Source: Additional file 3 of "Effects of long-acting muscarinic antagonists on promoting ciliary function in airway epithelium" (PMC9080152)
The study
The authors test whether long-acting muscarinic antagonists, inhaled bronchodilator drugs used for asthma and COPD, affect the cilia of the airway epithelium. They use mice, cultured mouse trachea and cultured human bronchial epithelial cells.

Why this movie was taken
It is the vehicle control for the drug glycopyrronium; Additional file 4 is the drug-treated counterpart. Wild-type female BALB/c mice, 8 weeks old, received PBS alone in the nose once daily for 7 days. On day 8 the trachea was removed, opened to expose the ciliated epithelium and imaged at room temperature (23–28 °C). Cilia tips were labelled with diluted Indian ink (1:100), so that the movement of single labelled tips could be followed. There is no fluorescent marker; the image is greyscale, a single panel. The methods give high-speed recording at 300 frames per second; the playback speed is not stated. No clock or scale bar is visible in the frames seen.

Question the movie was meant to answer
How do ink-labelled cilia tips move in the control trachea (how often, how far, and how fast in each direction), for comparison with the drug-treated trachea?

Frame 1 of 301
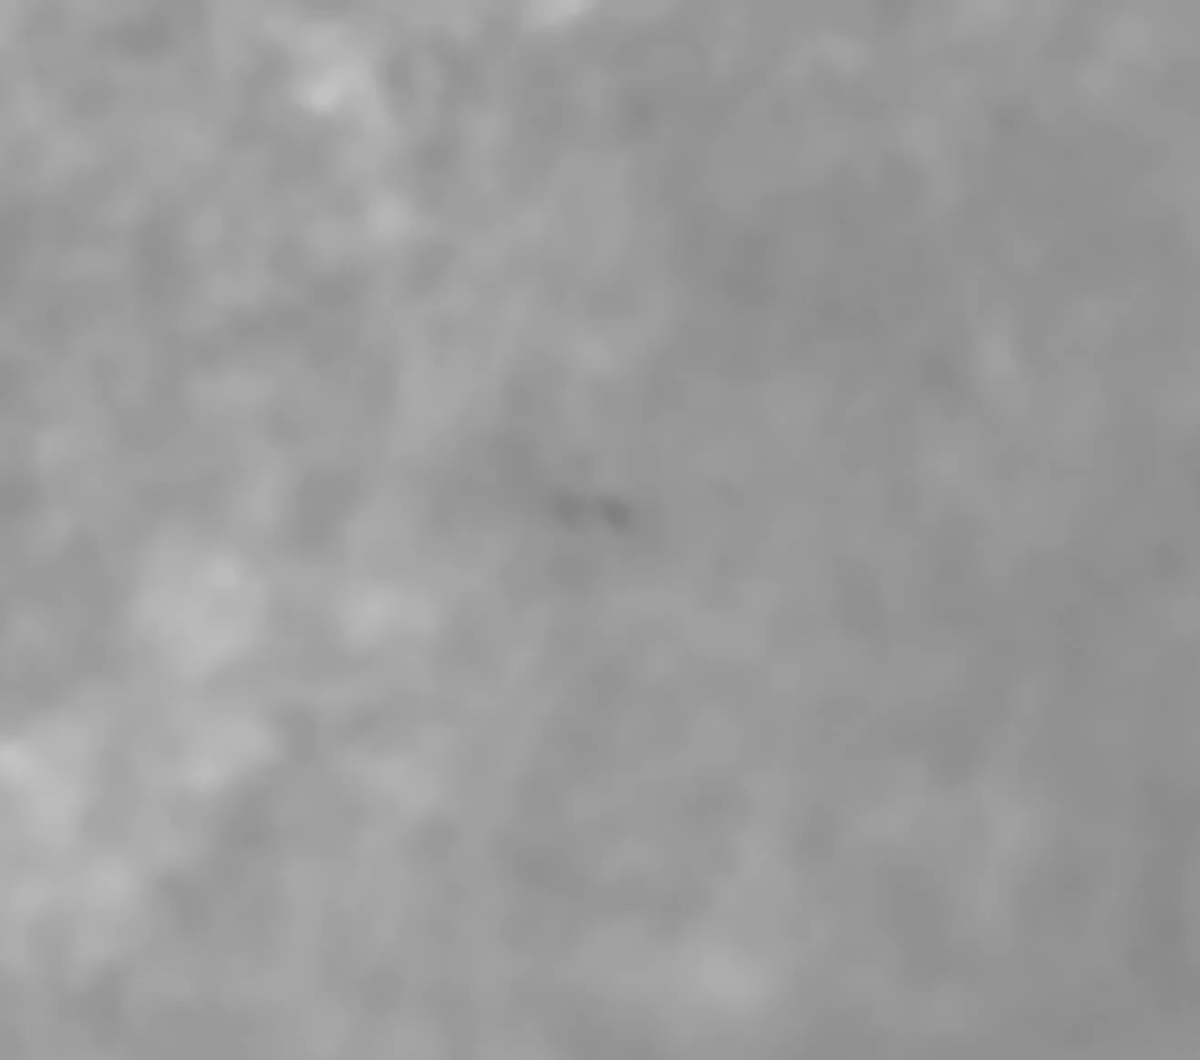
The ciliated epithelium of a mouse trachea, opened and viewed from its airway side, is the system here. Each multiciliated cell carries a couple of hundred motile cilia, in which dynein arms burn ATP to slide the nine outer microtubule doublets against each other and bend the shaft. In airways generally, a fast effective stroke sweeps the extended tip through the fluid and into the underside of the mucus, and a slower, bent recovery stroke returns it; this asymmetry pushes mucus toward the larynx. Calcium and cyclic nucleotides tune the beat, and acetylcholine acting on muscarinic receptors can raise it, so a muscarinic antagonist might plausibly slow clearance. This trachea received only PBS for a week and supplies the baseline.

Unlabelled cilia are too thin and crowded to separate, and the carpet appears only as soft mottling. Ink gives one spot contrast: two small dark specks lie side by side near the middle of the field, probably ink stuck to one tip or to neighbouring tips, although ink caught in mucus would look similar. One frame cannot show whether the cilia are beating or which stroke phase this is; repeated return of the specks along the same path would identify a tethered, beating tip.

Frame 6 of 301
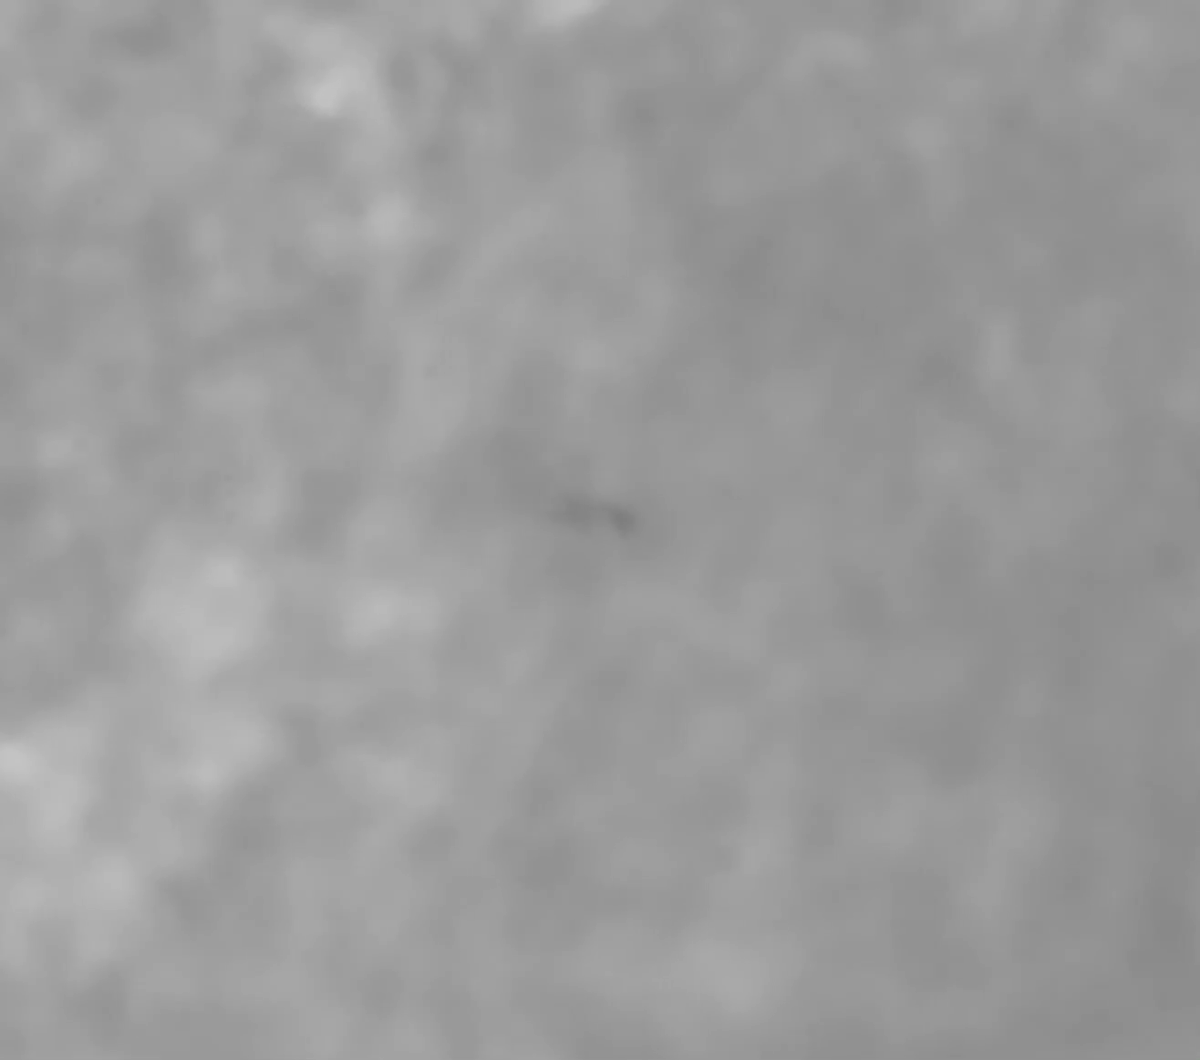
The ink-marked structure comes to rest over these five frames. The two specks take one small step away from the brighter epithelium, a fraction of their own spacing, then hold still for about three frames; in the last frame they give the first slight hint of moving back. They keep their separation, now joined by a faint dark bridge. This suggests one piece of ink, or ink on neighbouring cilia moving together, rather than two independently beating tips, though ink held in a mucus strand would also fit.

If each movie frame is one recorded frame at 300 per second, the interval is about 17 ms. Mouse tracheal cilia at room temperature commonly beat at around 10–15 Hz (median 14.9 Hz in ink-labelled tracheae, PMC7590254), so this would be about a fifth of a cycle. A tip in its effective stroke should cover much of its arc in that time. A last small step followed by stillness fits a cilium reaching a turning point and pausing there, but also one held back by its load. The surrounding carpet shows only faint changes in texture, and no clear return movement has yet been seen, so beating remains unproven.

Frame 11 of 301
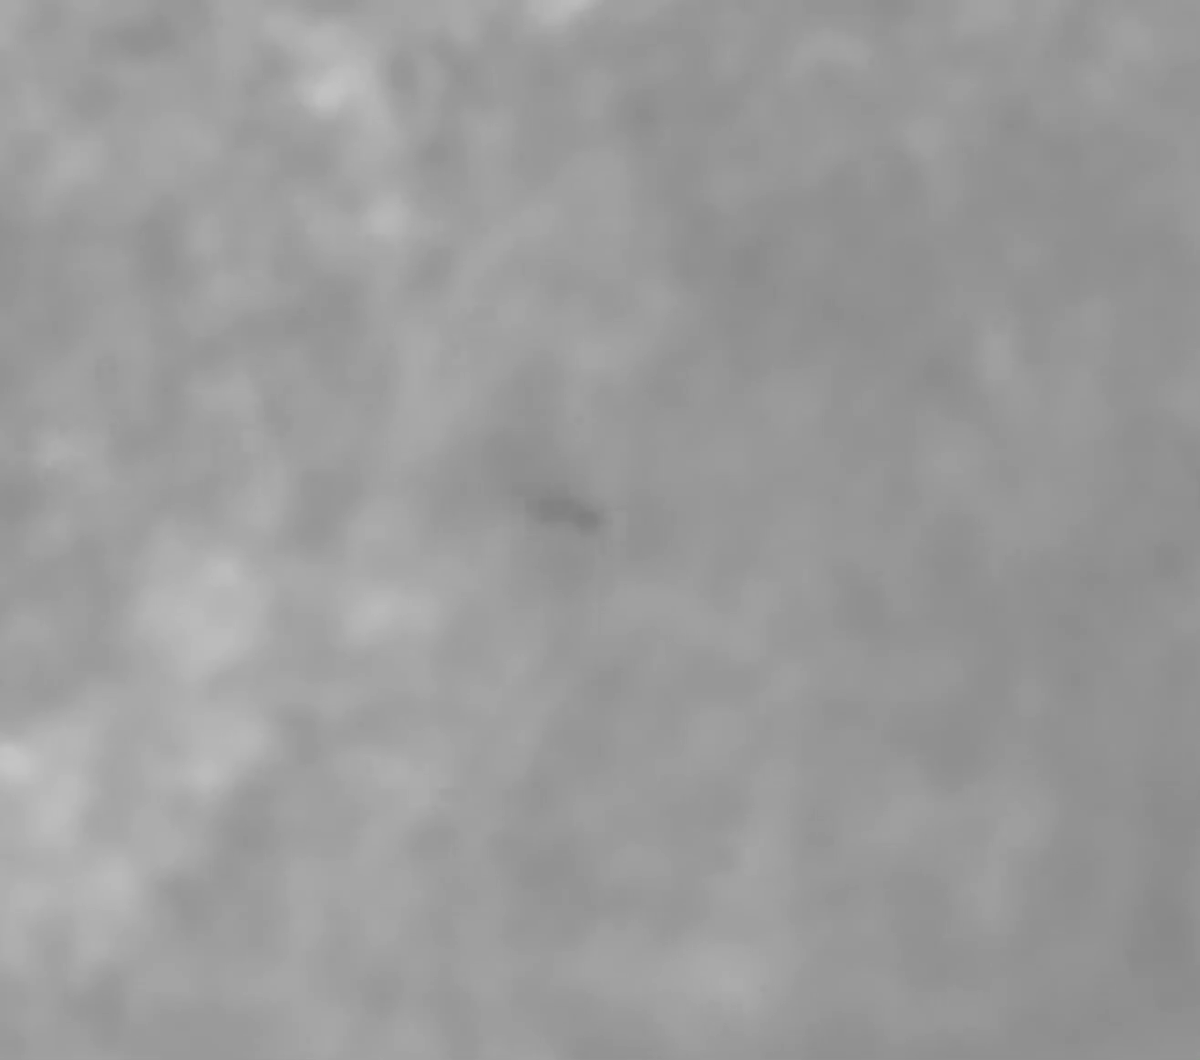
The ink-marked cilia are now travelling slowly in one direction, toward the brighter side of the epithelium. The leading end holds nearly still at first and then follows, while the trailing end advances by a small step almost every frame, so the two specks draw together into one short bar. That weakens my earlier suggestion of a single rigid piece of ink. Two neighbouring tips slightly out of phase would close up like this, and so would one ink-coated shaft changing its tilt, or ink in stretchy mucus.

The gradual, slightly quickening motion has no abrupt sweep. It would suit a recovery stroke, in which dynein-driven bending is thought to spread from the base and draw the tip back, but the start of an effective stroke is also possible. A fast movement the opposite way would identify this phase as recovery. The tip has not yet reversed within this interval, so amplitude and beat frequency cannot be read.

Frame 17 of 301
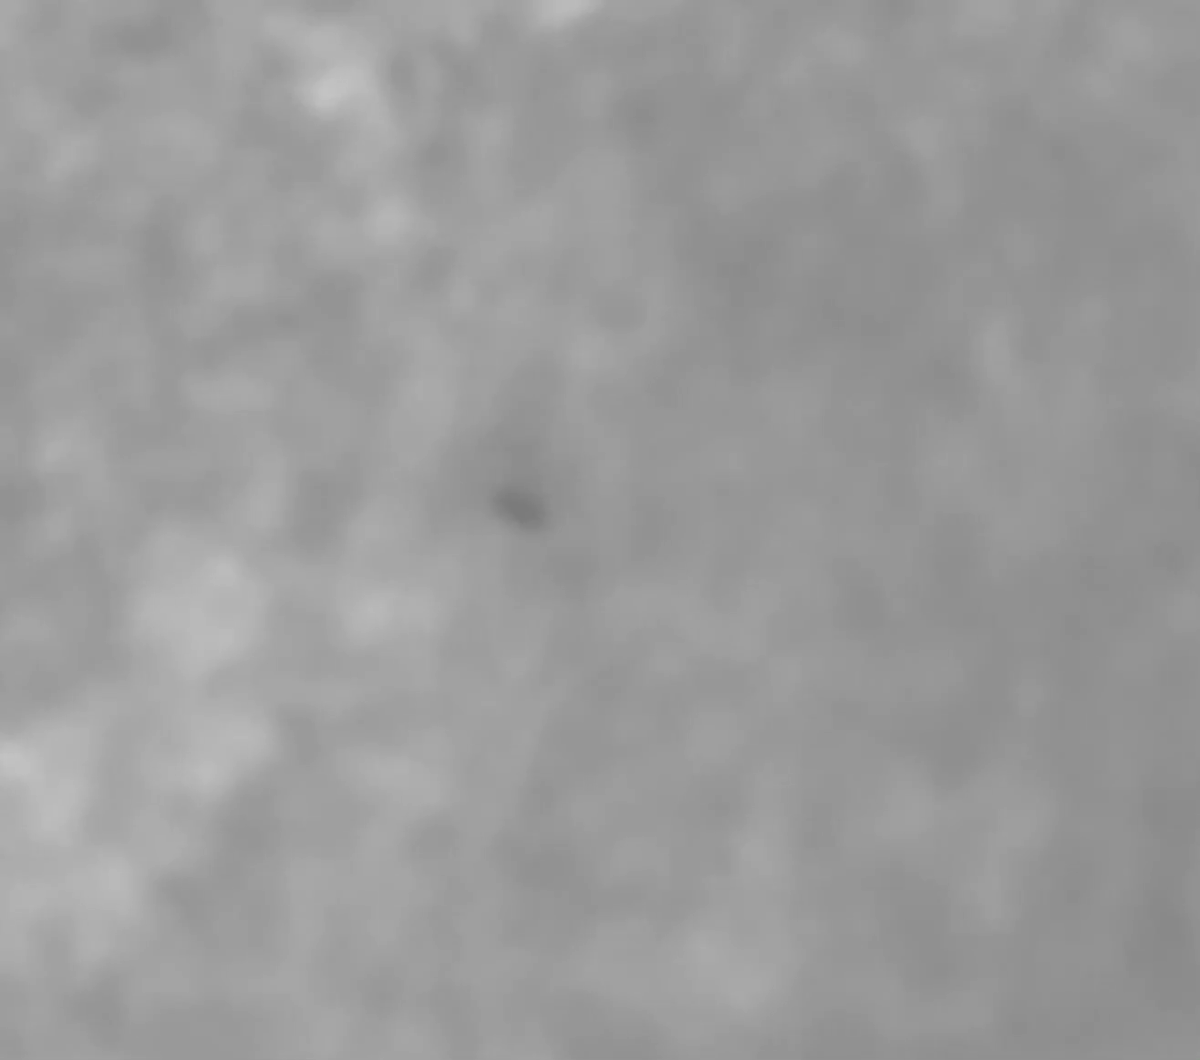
The ink-marked tip finishes this leg of its travel and comes almost to rest, as a cilium would near one end of its beat. It keeps moving toward the brighter epithelium, travels fastest early in the interval, then slows until the last two frames nearly coincide. The trailing end catches up with the leading end on the way. Drifting ink would have no obvious reason to brake like this, whereas a tethered shaft must stop before the opposing set of dyneins bends it back. That favours a beating cilium, although mucus pulled by cilia could also stall.

The two specks have closed into one short, darker body. This fits a single ink-coated shaft seen more nearly end-on as it changes tilt, or neighbouring tips coming into register; a change in focal depth could also contribute.

At 300 frames per second, the interval would last 20 ms. The gradual approach still suits a recovery stroke, but the tip has not reversed, so the stroke remains unidentified and beat frequency unmeasured.

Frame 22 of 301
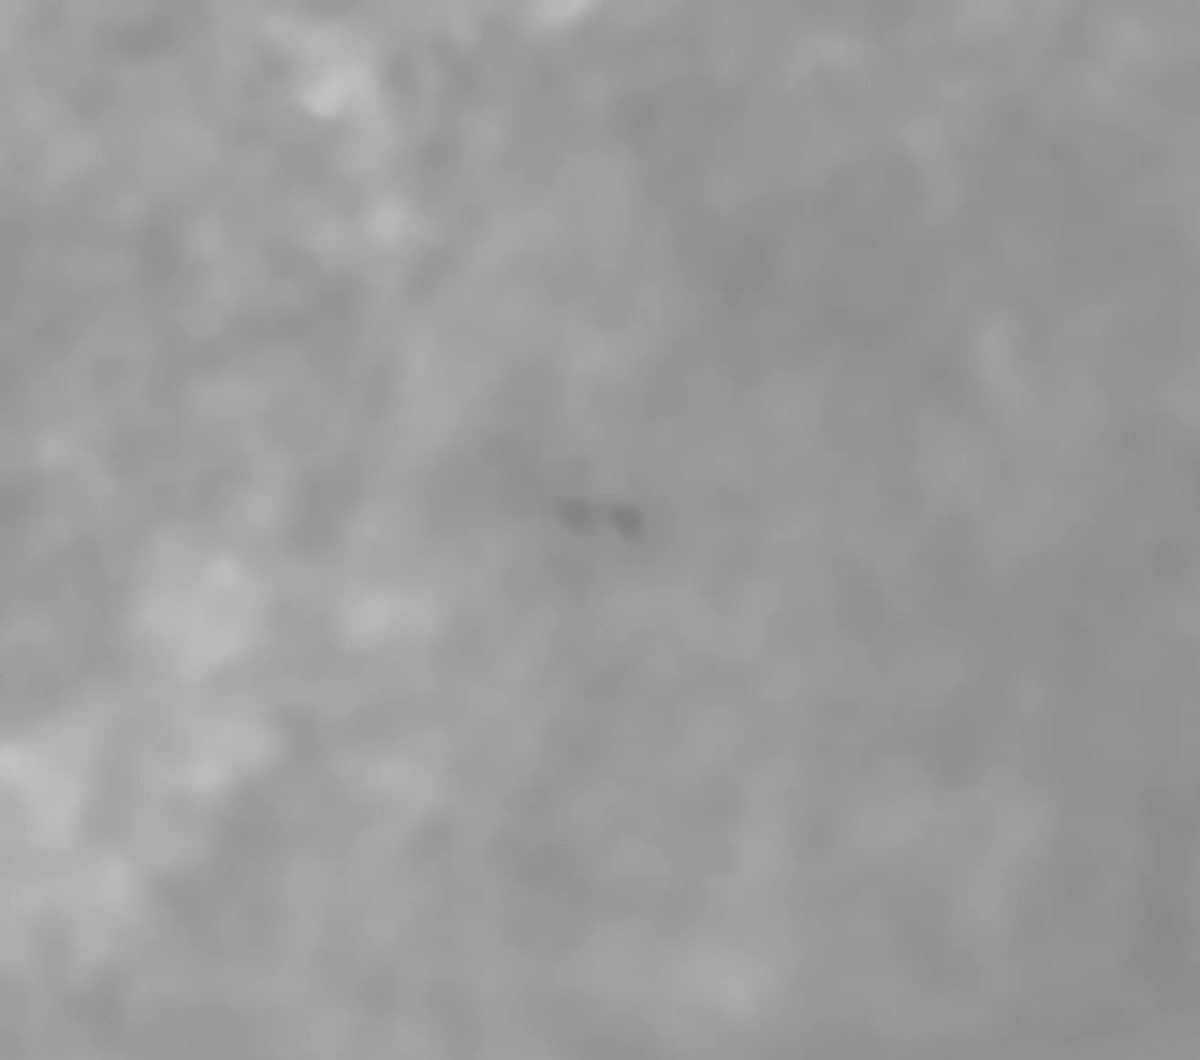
The ink-marked tip reverses and sweeps back, as expected of a tethered cilium when dyneins on the opposite side of the axoneme take over. Within about three frames it recovers roughly the ground lost over about ten, reaching the middle of the field near where it started, then comes almost to rest. The fast leg is probably the effective stroke and the earlier slow leg the recovery stroke, so mucus would be driven away from the brighter epithelium; the larynx is not marked to confirm this.

The leading end departs first and the single body reopens into two linked specks, blurred in mid-sweep by speed. Recovery of the original pair favours ink on one shaft changing tilt, or on coupled neighbours, over free drift; elastic mucus tugged by cilia remains possible.

If playback keeps 300 frames per second, the sweep lasts about 10 ms. From rest to rest takes about 19 frames, suggesting roughly 16 Hz, but one cycle cannot show regularity.

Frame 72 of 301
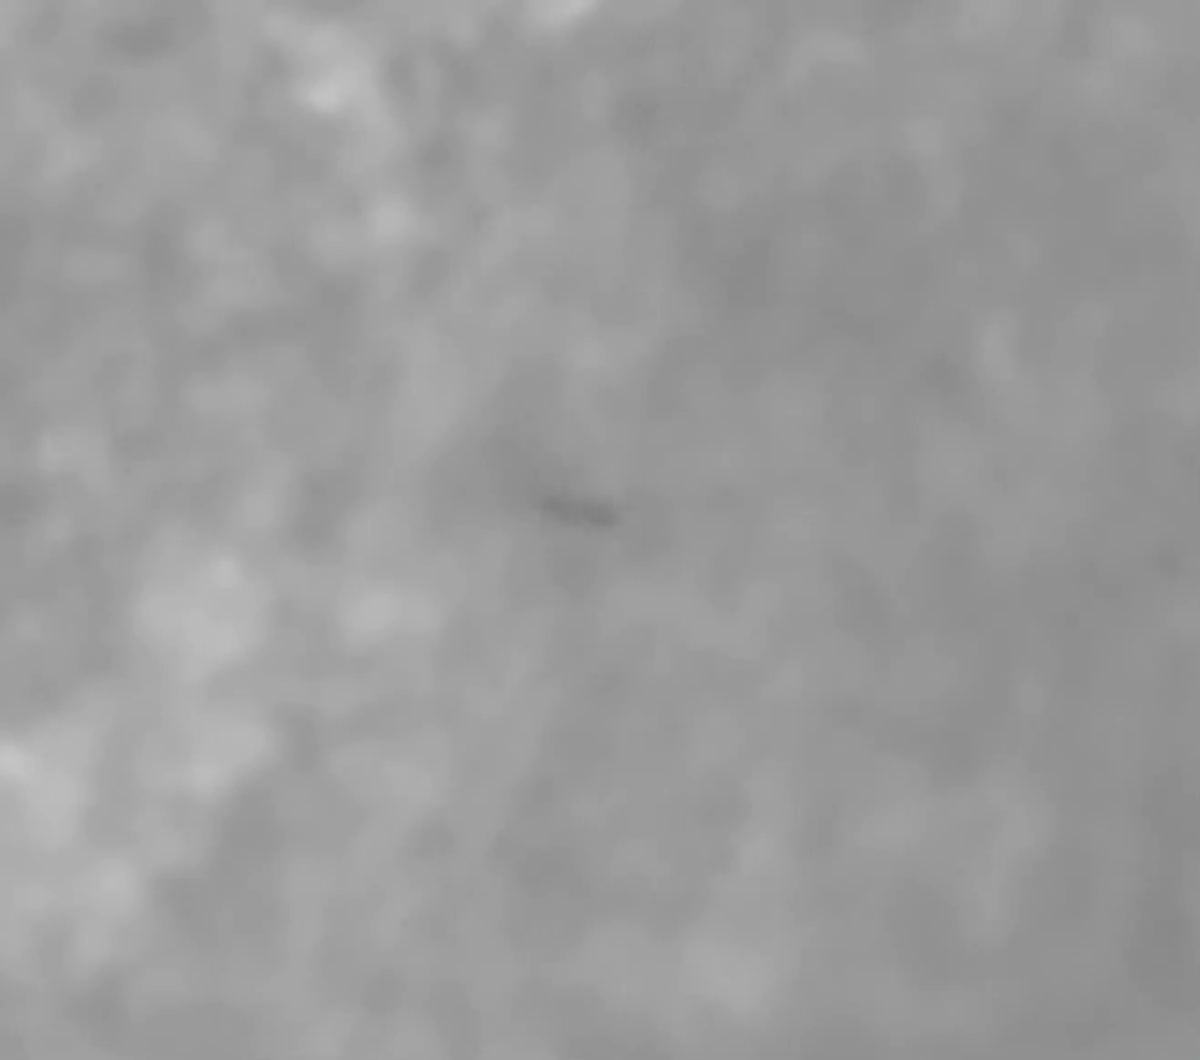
The ink-marked cilium settles into a steady beat: its tip is carried back and forth along the same line, with no net drift. After rapidly moving away from the brighter epithelium in about five or six frames, the specks reach nearly the turning point seen earlier, linger there for several frames, then creep back and close into one dark body. The whole cycle takes about 21 frames, or roughly 14 Hz at 300 frames per second, slightly longer than the first beat. The recovery stroke also carries the tip farther toward the brighter epithelium than it did the first time, so reach grows by about a fifth.

This repetition argues strongly for a tethered tip rather than ink carried in flowing mucus. The pause follows the fast leg, as in other mammalian airways, where cilia rest at the end of the effective stroke before recovering. That strengthens the stroke assignment and suggests that the near-stillness I first attributed possibly to load was this normal rest. Dynein activity probably switches sides with stable timing, while the bend it builds varies in size from beat to beat.

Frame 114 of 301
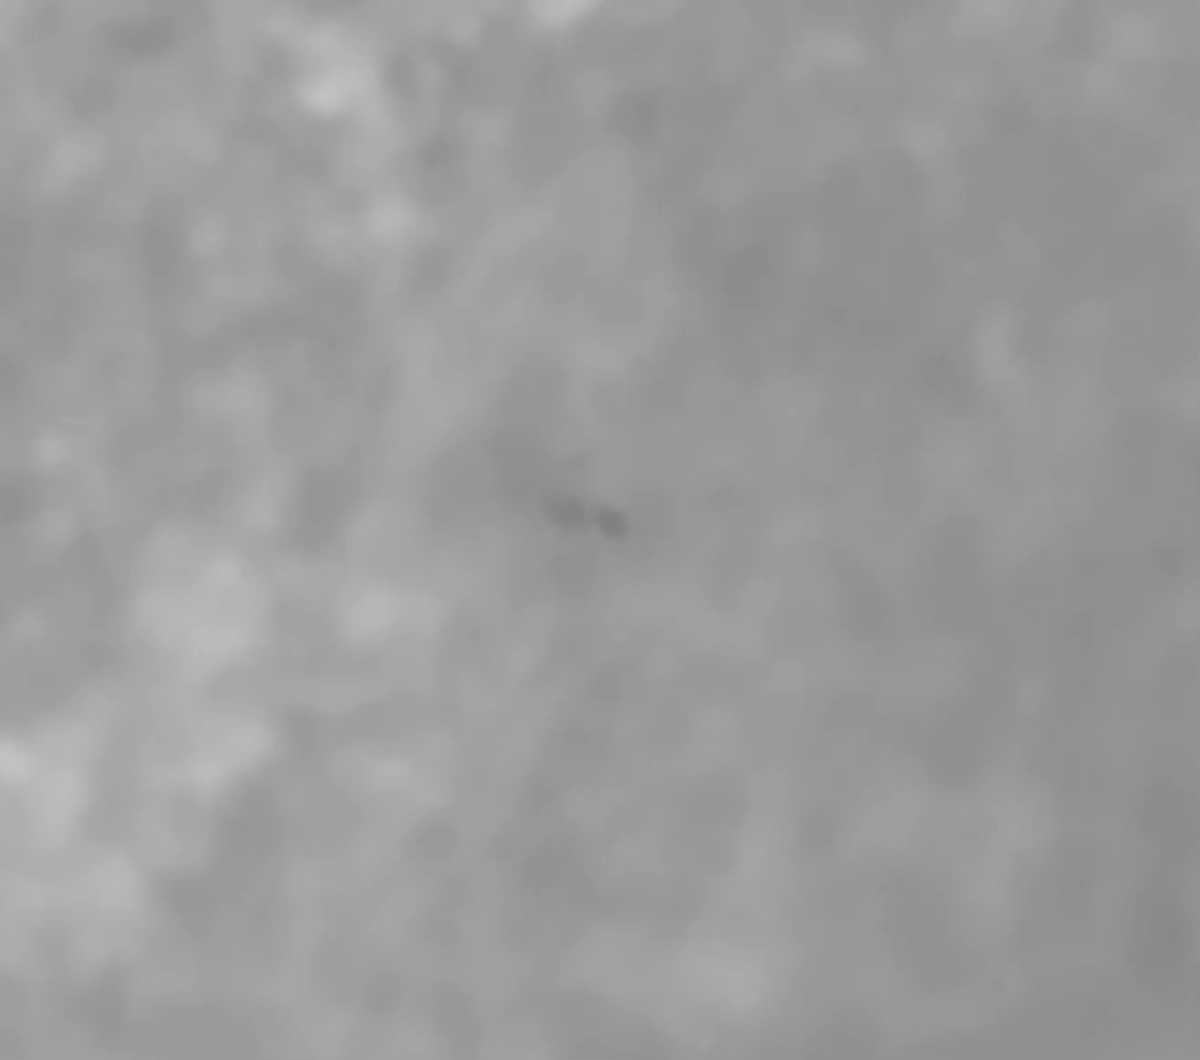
The marked cilium is still beating in the same pattern about two cycles later, without drift or a large loss of reach, but its effective strokes are gentler. The ink starts as a short bar, closes into one dark body at the turning point nearest the brighter epithelium, then sweeps away within about five to eight frames and reopens into two specks. Peak sweep speed is about a quarter below that of the first two sweeps. The tip next creeps back only slightly over some eight frames. It lags its position of one 21-frame period earlier by a frame or two, having gone less far into its return, so timing varies slightly between beats but stays near 14 Hz if playback is 300 frames per second.

The return is not uniformly slow: after the creep, the tip moves quickly just before closing, in this interval at about three-quarters of the peak forward speed. Much of the asymmetry therefore lies in the rest and slow start, probably while dynein activity switches sides and the new bend develops. This refines my earlier picture of a simply slow recovery stroke. The surrounding epithelium shows no lasting change.

